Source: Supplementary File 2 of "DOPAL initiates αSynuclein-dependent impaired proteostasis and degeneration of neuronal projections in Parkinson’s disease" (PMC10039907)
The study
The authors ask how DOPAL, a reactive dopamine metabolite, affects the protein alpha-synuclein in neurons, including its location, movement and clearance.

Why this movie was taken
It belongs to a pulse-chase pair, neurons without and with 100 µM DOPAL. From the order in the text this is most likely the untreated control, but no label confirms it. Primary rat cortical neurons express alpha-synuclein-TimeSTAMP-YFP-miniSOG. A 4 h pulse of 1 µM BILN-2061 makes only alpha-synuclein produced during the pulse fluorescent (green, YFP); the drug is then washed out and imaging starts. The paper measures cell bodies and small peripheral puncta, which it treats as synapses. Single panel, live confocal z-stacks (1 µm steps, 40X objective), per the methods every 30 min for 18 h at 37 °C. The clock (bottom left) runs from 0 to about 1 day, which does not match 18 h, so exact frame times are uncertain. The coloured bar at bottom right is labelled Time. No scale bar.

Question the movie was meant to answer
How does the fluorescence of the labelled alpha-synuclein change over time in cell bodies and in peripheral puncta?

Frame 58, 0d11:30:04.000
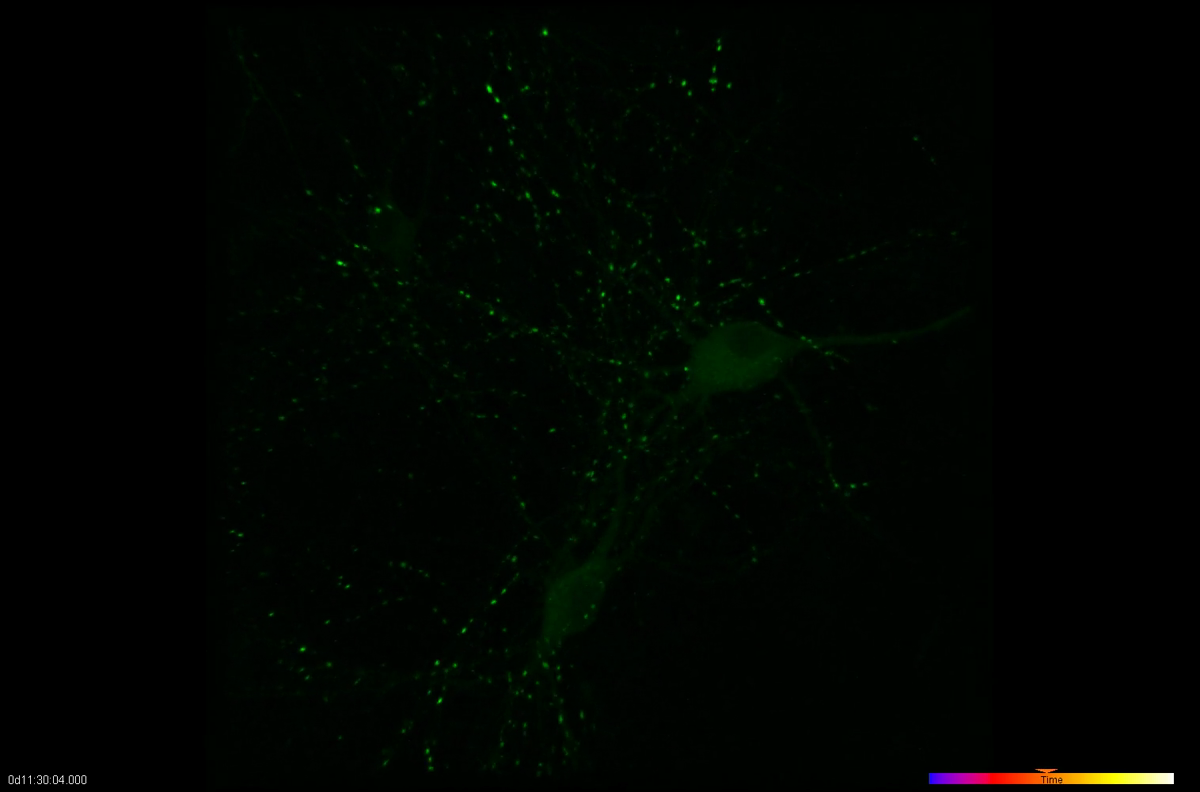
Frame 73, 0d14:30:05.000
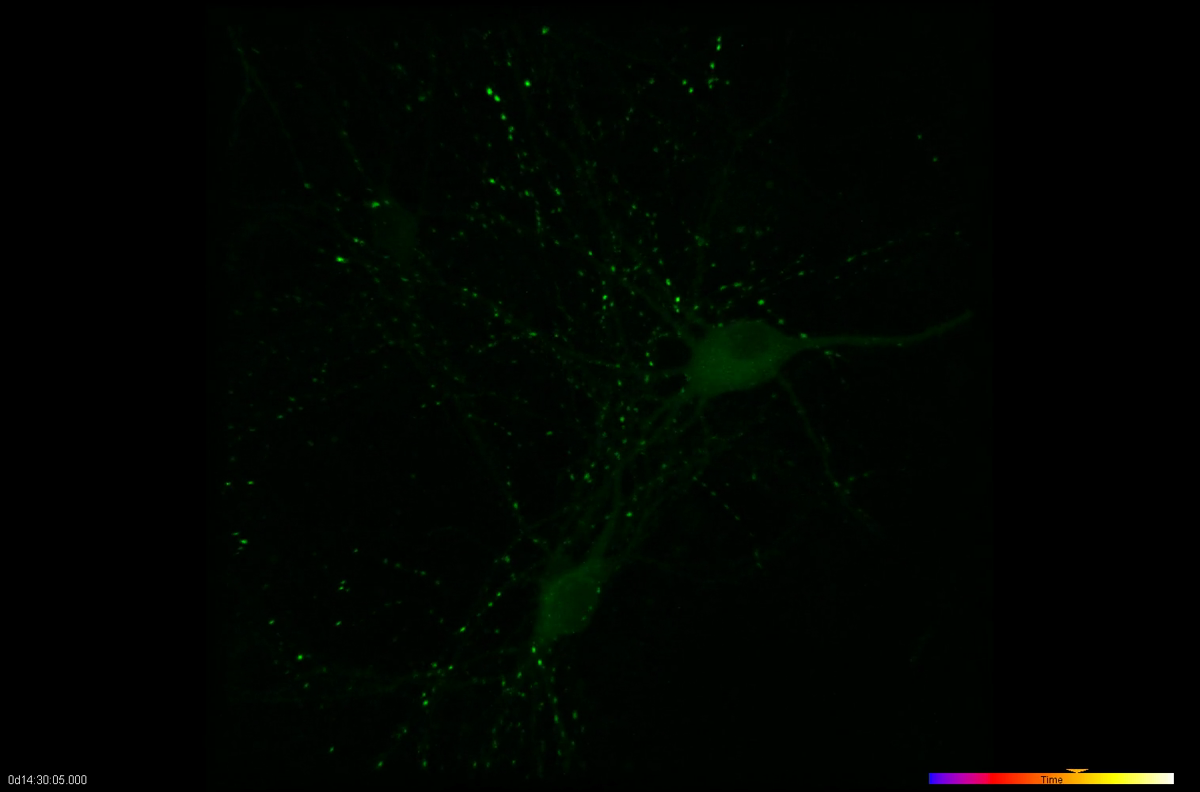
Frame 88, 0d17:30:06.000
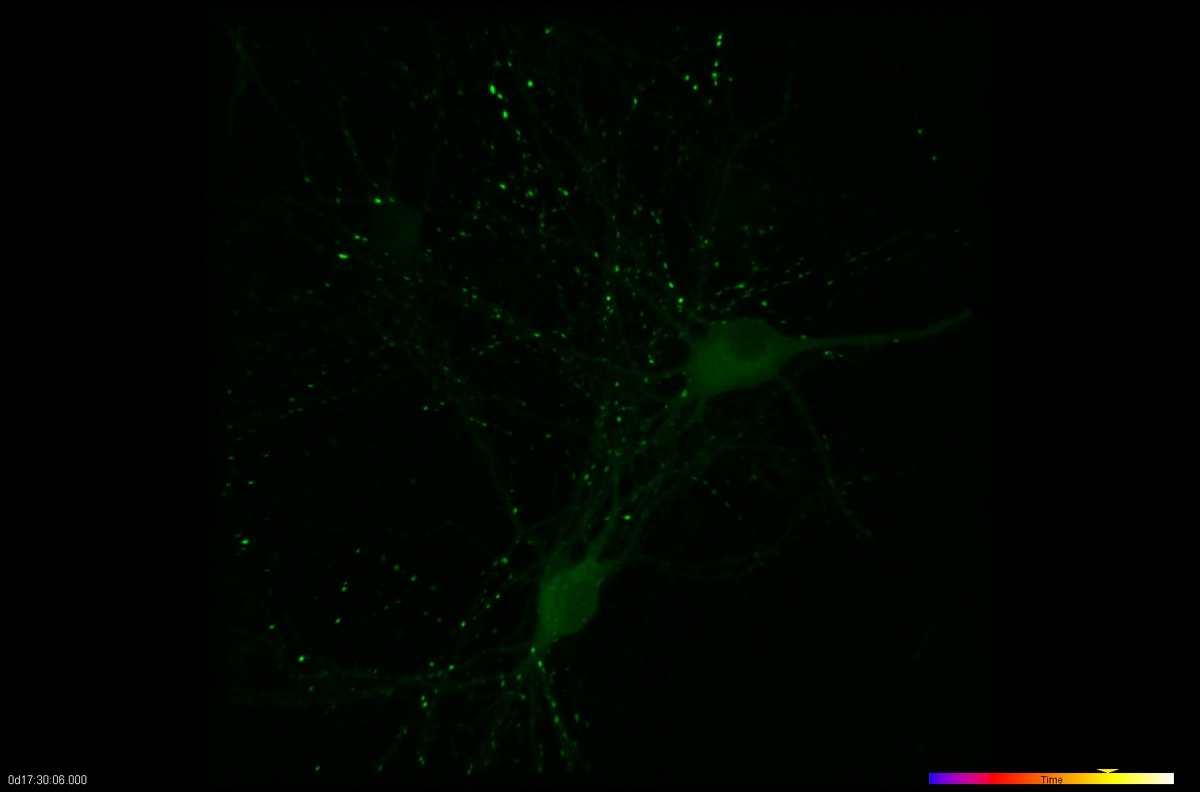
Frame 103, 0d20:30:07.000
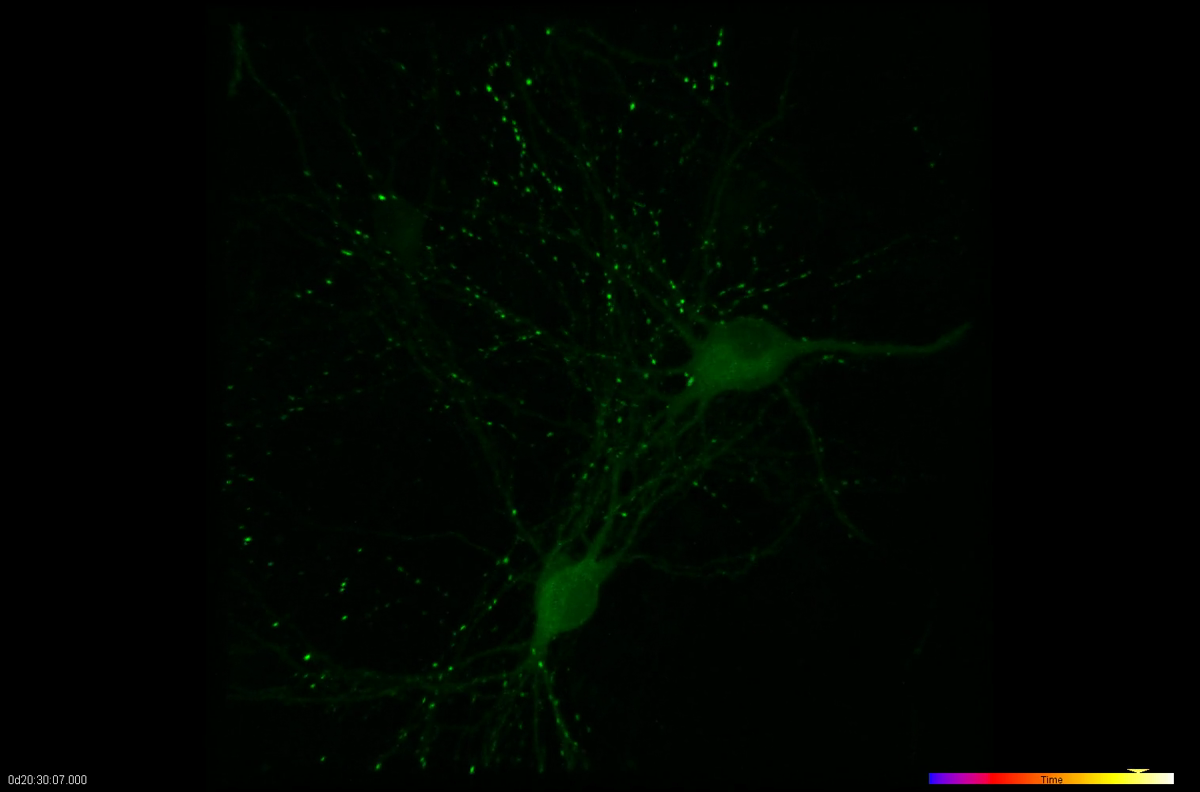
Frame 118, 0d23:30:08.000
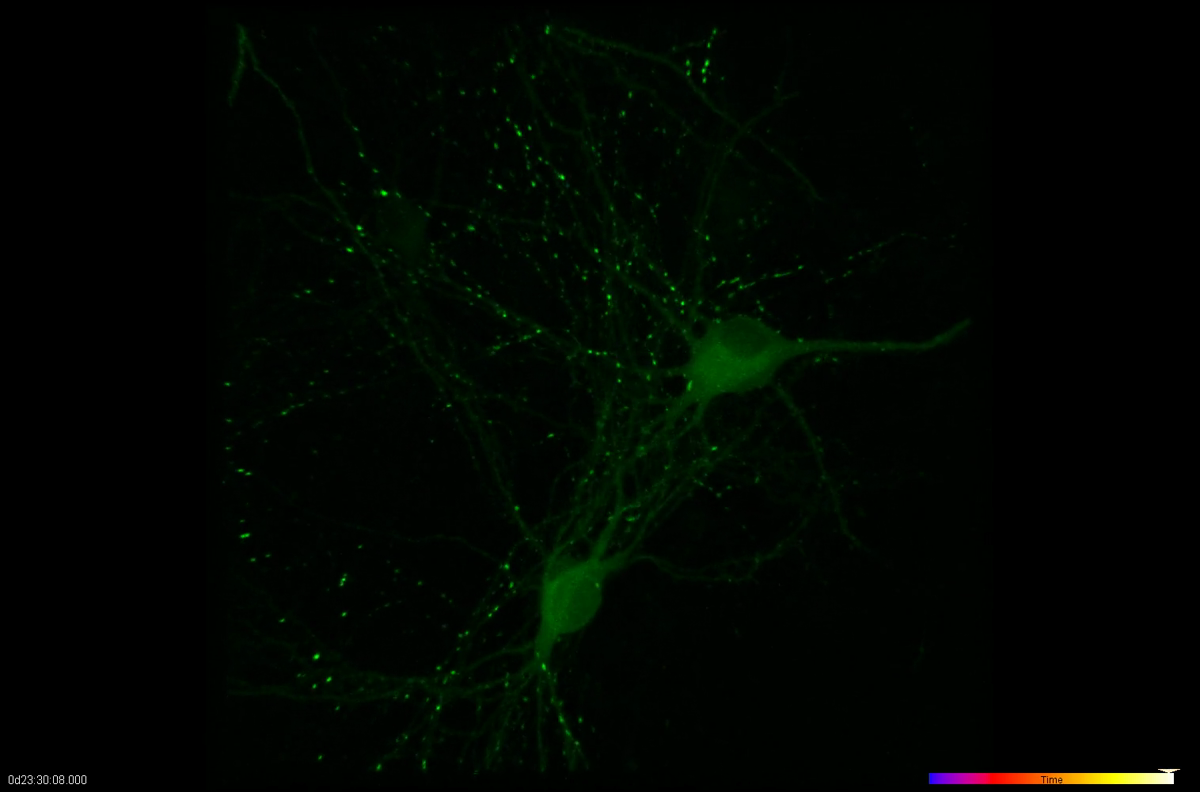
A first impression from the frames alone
Two neurons regain diffuse label late in the chase, on different schedules, while a third stays faint. Seen: the largest soma brightens from about 9.5 h and the lowest from about 12 h. Their processes brighten too, and the upper left soma barely changes. Established: after BILN-2061 washout, the labelled cohort should only move or be degraded. Inference: the rise needs a source of new fluorescence or a return of label. Candidates are copies escaping TimeSTAMP cleavage (protease saturated or expression rising), residual drug released from cells, increasing autofluorescence, or slow focus change. The stagger between cells argues against one global focus or laser change and favours a cell-specific source. If it is real, late pulse-chase values would overestimate survival of the original cohort.

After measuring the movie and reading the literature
Pulse-labelled synuclein returns to two of three neurons
After a fluorescent pulse of alpha-synuclein faded from three neurons, two of the three brightened about threefold again hours later; the paper already reports this rise as an average and credits label returning from synapses, but in this one movie the field gains far more light than its visible synapses lose.

What cannot be tested here comes first. No movie without the drug pulse, no block of protein synthesis and no second cell colour were available, so the cause below is inference from one field of three neurons. One comparison, nocodazole alone, speaks against my preferred cause.

After washout, labelled alpha-synuclein should only move or be destroyed. In this untreated movie it fades in 3 of 3 somata and then returns strongly in 2. The largest neuron falls to 25% of its start by 8 h and reaches 82% at 24 h; the lowest falls to 16% by 10 h and reaches 47%. The upper left neuron rises only from 16% to 22%. The two rises start hours apart under two fits, 7.2 and 10.9 h or 8.0 and 12.25 h. Empty background does not rise and saturation is negligible. The observation stands.

The rise is already published. The paper reports a 75% fall and a 'rerise to 50%' in 41 somata, and its snapshots show this very field, flipped, including the third cell that stays faint. It credits clearance plus retrograde traffic from synapses.

The light balance fits that cause poorly. From 10.5 h to 24 h diffuse light gains 1,344 thousand units. Visible puncta lose 43 thousand and then brighten. The gain is 12 to 35 times the loss under four assumed display scales. The one thick process measured brightens with its soma, not from its far end. Against this, puncta lost 335 thousand before the rise, and label could have waited in axons too dim or distant to see.

The other movies divide. With nocodazole alone 0 of 2 somata recover, as blocked transport predicts, although poor health or synthesis would look the same. With nocodazole plus DOPAL 2 of 4 rise clearly and a third slightly, among confounding granules. With DOPAL alone 0 of 6 end above 1.2 times their trough.

New fluorescence is the better single reading, perhaps 55%. Copies made after washout may fold before the protease cuts them; folded YFP survives cutting, and a related zebrafish reporter shows uncut fresh copies and neighbours differing in synthesis. A steady leak alone would not rise, so something must change with time, and nothing here shows what.

If right, late soma values overstate survival of the first cohort. I do not claim a second set of synapses: site overlap was inconclusive. Left as new are the stagger, the balance and the extra six hours; interest is modest.

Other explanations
1. Retrograde return from synapses (the paper's reading), about 20% as main source. For: no rise with nocodazole alone; puncta loss precedes the soma rise. Against: too little light lost by visible puncta, puncta rising during the soma rise, no distal-first order in the one process measured, and a rise in 2-3 of 4 somata under nocodazole+DOPAL. Off-field or dim axons could still supply label, and nocodazole may reduce synthesis or health. 
2. Residual BILN-2061, about 10%. Would also be new light and could differ by cell; but it should act early, when 3 of 3 somata fall for at least 8 h. Not tested. 
3. Uncleared YFP/miniSOG fragments or fragment complementation as degradation slows, about 5%. Also new light; one channel cannot test it. 
4. Autofluorescence, pH, focus or cell shape, about 10%. Against: background does not rise, third cell rises little, rising somata keep their area, 2 of 2 nocodazole somata stay dark. Per-cell focus or pH is not excluded without a second fill.

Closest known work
PMC10039907 (source; opened): the same rise as a mean, credited to retrograde return. Left as new: the onset difference between two cells, the light balance, the 18-24 h continuation and the late puncta rise, in one field. 
PMC6310896 (opened): nearest outside paper. Related zebrafish reporter; weak no-drug signal is copies made in the last hour, removed by cycloheximide; similar neurons differ in synthesis, thought to come in phases. Differs: epitope tag, fixed embryos, no washout time course. 
PMC2868057 (opened): synuclein-GFP somata recover after bleaching with half-time near 1 h; new synthesis and return not separated. Same ambiguity, no timed label. 
PMC7255903 (opened): incomplete or residual HaloTag label distorts turnover. Same kind of error, different tag. 
Butko 2012 (TimeSTAMP-YFP-miniSOG) was not found by the search and not opened.

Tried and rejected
Nuclear/cytoplasmic ratio as a sign of fresh protein: the window could leave the nucleus and projection mixes layers; not used. In the lowest cell the ratio stays high (0.5-0.6) during the rise, which does not show a fresh, nucleus-excluded pool. 
Late puncta at new sites: not shown. Site overlap 3 h to 24 h is 0.11 against 0.08 by chance (up to 0.16 with the best shift), but overlap falls for short gaps too (3 to 9 h, 0.18); 52 of 380 late puncta lacked an earlier signal, fewer than at shifted positions. I therefore dropped the claim of a second set of terminals. 
Local puncta: two of three regions rise to the end; the top region peaks near 20 h and then falls. 
Trough-time map: too noisy to give direction of spread. 
Nocodazole+DOPAL as a clean transport test: granules confound it. 
A check gave no output and was replaced by a check.

